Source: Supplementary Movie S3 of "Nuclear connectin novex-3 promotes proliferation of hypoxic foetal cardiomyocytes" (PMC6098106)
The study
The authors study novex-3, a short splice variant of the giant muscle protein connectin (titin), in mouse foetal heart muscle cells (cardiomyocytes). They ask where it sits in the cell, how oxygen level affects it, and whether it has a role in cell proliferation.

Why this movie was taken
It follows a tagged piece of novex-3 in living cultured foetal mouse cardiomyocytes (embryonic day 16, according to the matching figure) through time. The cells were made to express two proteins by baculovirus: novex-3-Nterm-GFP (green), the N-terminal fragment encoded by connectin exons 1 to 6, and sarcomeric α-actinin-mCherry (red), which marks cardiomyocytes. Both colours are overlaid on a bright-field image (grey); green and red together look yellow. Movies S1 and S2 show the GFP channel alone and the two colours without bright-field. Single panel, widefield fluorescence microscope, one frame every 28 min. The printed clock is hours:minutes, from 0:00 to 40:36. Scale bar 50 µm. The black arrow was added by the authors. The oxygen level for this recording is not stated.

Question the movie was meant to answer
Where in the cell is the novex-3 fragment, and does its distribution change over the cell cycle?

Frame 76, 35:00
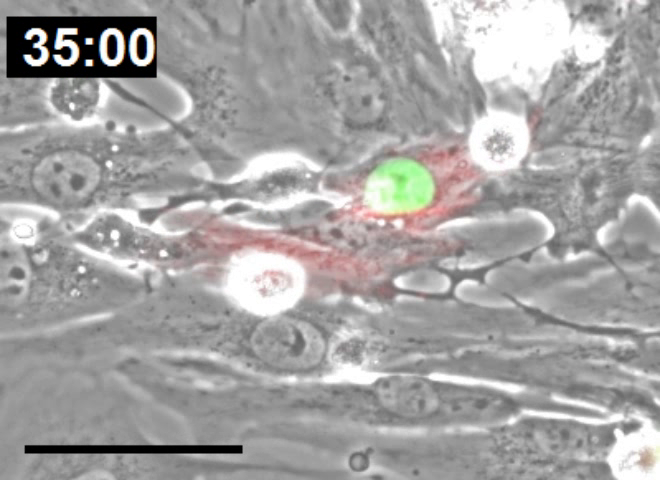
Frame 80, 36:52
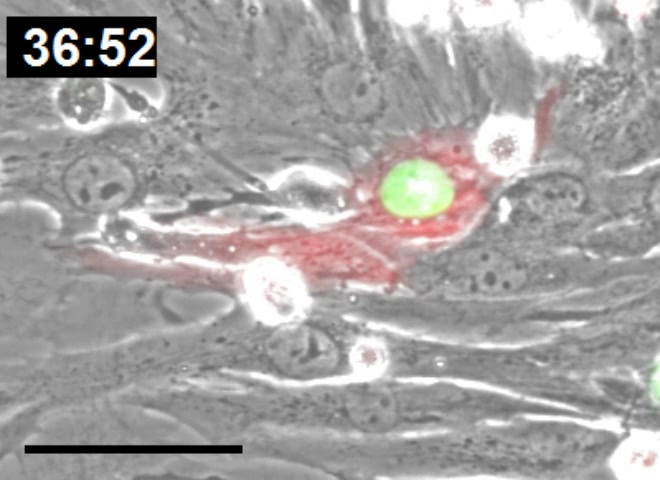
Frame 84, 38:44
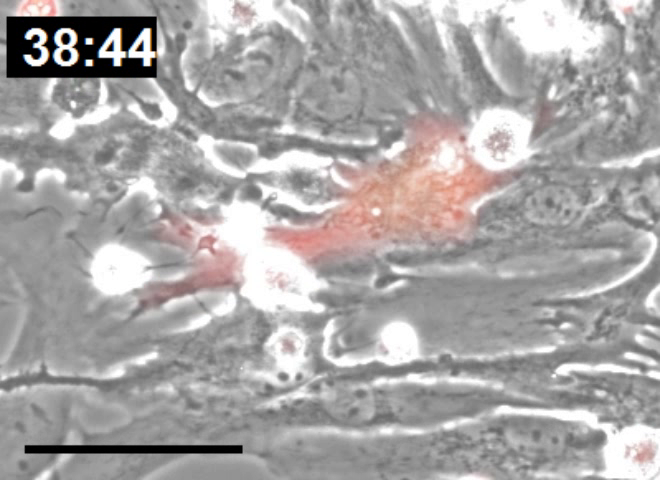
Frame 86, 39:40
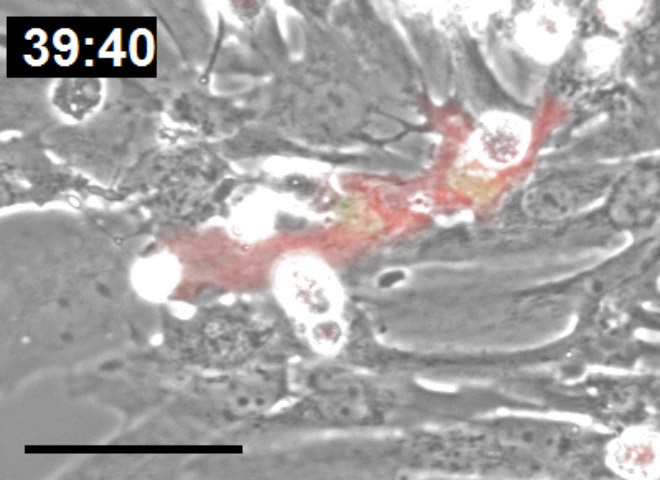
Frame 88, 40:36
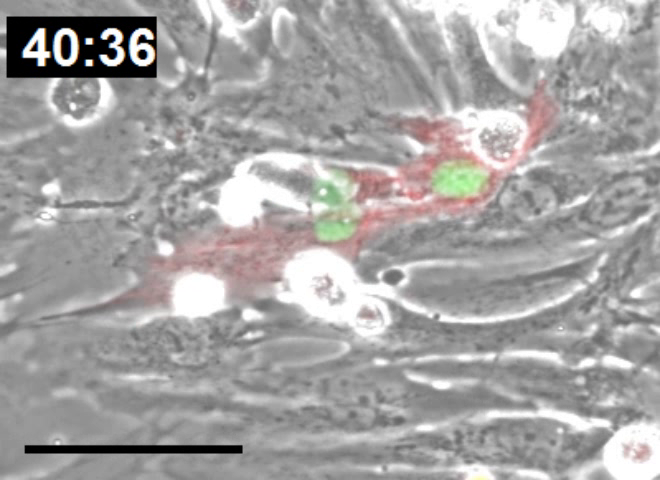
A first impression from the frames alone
Sarcomere bands last until shortly before nuclear envelope breakdown and are back within about two hours of it. Frames: α-actinin cross-bands wrap the nucleus at 36:24. They are not resolved around it at 38:16 and are absent from a mottled, intense α-actinin pattern in the sharp frame at 39:12. They are visible again between and around the two nuclei at 40:36. Established: α-actinin leaving and rejoining Z-discs around mitosis has been described in rat cardiomyocytes. Inference: banding is lost for at most about four hours and perhaps much less. This suggests a late, cell-cycle-triggered release of Z-disc material that is reused, and not slow turnover. New material alone seems unlikely to restore regular spacing so fast.

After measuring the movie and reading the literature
Muscle bands flank cell division; gap mostly blur
In one dividing foetal mouse heart cell the striped muscle scaffold is clear two hours before the nuclear membrane opens and again about two hours after; the loss in between cannot be separated from poor focus in this movie, although it is already known from other heart cells.

The test the claim most needs, a focus-matched comparison, did not establish the loss of bands. Z-stacks, a chromatin marker, photoconversion and further cells are not available. Everything here is 1 cell, 1 division, 1 recording.

Sarcomeres are the striped contractile units of heart muscle, and α-actinin marks their borders. The first reader proposed that the stripes last until shortly before the nuclear envelope opens, vanish, and return within about two hours, built from reused material.

The stripes on either side of mitosis are real. In Movie S2, which lacks the bright-field layer, bands about 1.8-2 µm apart surround the nucleus at 36:24 and lie between the two nuclei at 40:36. The late bands are not compression blocks or green crosstalk. The GFP fragment leaves the nucleus between 38:16 and 38:44, so bands are visible 1 h 52 min to 2 h 20 min after envelope breakdown.

The gap is not secure. Focus drifts through the recording, and in 25 interphase frames the detected bands follow edge sharpness closely (Spearman 0.86). Frames 80-83 and 87 have as many bands as interphase frames of equal sharpness. Frame 85 (39:12), which the reader called sharp, has none in 7641 lines, but five equally sharp interphase frames have a median of only 0.01%. At a more sensitive threshold frames 85 and 86 do fall below their matched frames, and frame 85 has a mottled texture. Artificial blur also favoured loss in frame 85, while a Gabor score did not. Loss is therefore plausible, but the pixels alone do not show it, and they cannot time it within the 4 h 12 min window.

The best explanation is still the normal mitotic cycle of sarcomere disassembly and reassembly, because others have shown it. The source paper's fixed cells are intact in interphase, begin to disassemble in prophase and are diffuse in metaphase. Fan and colleagues (PMC4467976) filmed loss within 30 min or less in a rat cell, saw reassembly begin in late telophase in fixed cells, and found induced reassembly within an hour that cycloheximide did not affect. A zebrafish study (PMC8489017) filmed local breakdown with envelope breakdown and reassembly at 1 h-1 h 40; it reports a role for proteolysis, which Fan does not.

The trigger and the reuse of old protein are untested in this movie. What is left as new is one live foetal mouse example with coarse timing. Return from the middle of the cell would be mildly new, but blur hides the order. I rate the biology as already known and the interest as low.

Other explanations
1. Blur and cell rounding alone hide persistent bands (about 15% as full explanation for this cell). For: sharpness predicts trains across 25 interphase frames (Spearman 0.86); frames 83, 85 and 87 are not different at the main threshold; frames 70 and 72 lose bands without mitosis. Against: 1% threshold in frames 85 and 86, the mottled texture, fixed cells.
2. Bands persist partly, outside the focal plane or at the periphery (about 15%, overlaps with 1). No z-stack, so untested.
3. Frame 88 bands are compression or crosstalk (about 3%). Spacing drifts across the block grid; no series in green.
4. New synthesis rebuilds the bands (below 10%). Untestable here; rat cycloheximide data argue against.
5. Gradual disassembly over the two hours before envelope breakdown (about 10%). Frames 80-83 are at or within focus-matched interphase levels, so it is neither shown nor excluded.

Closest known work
Nearest: PMC4467976 (Fan 2015; passages opened). Same: α-actinin bands lost in prophase/prometaphase around envelope breakdown, within 30 min or less in a live cell; reassembly from late telophase/cytokinesis; near-intact striation within 1 h after CDK1 inhibition, unaffected by cycloheximide. Differs: neonatal rat, confocal, Halo tag; natural reassembly from fixed cells, margin first.
PMC8489017 (opened): adult zebrafish slices, live actinin-EGFP; local breakdown with envelope breakdown (0-40 min), reassembly after nuclear division (1 h-1 h 40). It reports proteasome/calpain dependence, unlike Fan. It cites Uribe 2018 and Ahuja 2004 (not opened).
PMC8880351 (opened): human iPSC cardiomyocytes, fixed troponin T; sarcomeres not traced live.
Left as new: only one live foetal mouse example with coarse timing of the return.

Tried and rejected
Local 2D Fourier peak search: failed, locked onto myofibril borders near 10.6 px and did not separate known cases. Gabor coherence: confounded by edges; it gave frame 85 0.9% and frame 83 1.6% banded area, comparable with frame 88 (1.4%), so it did not support loss in those frames. Line-train detector: separated known cases. My first reading that frame 85 shows real loss rested on Gaussian-blur controls; natural-focus controls with 25 interphase frames did not uphold it at the main threshold, so it is withdrawn as a finding. Edge sharpness is an imperfect focus match in a rounded cell.

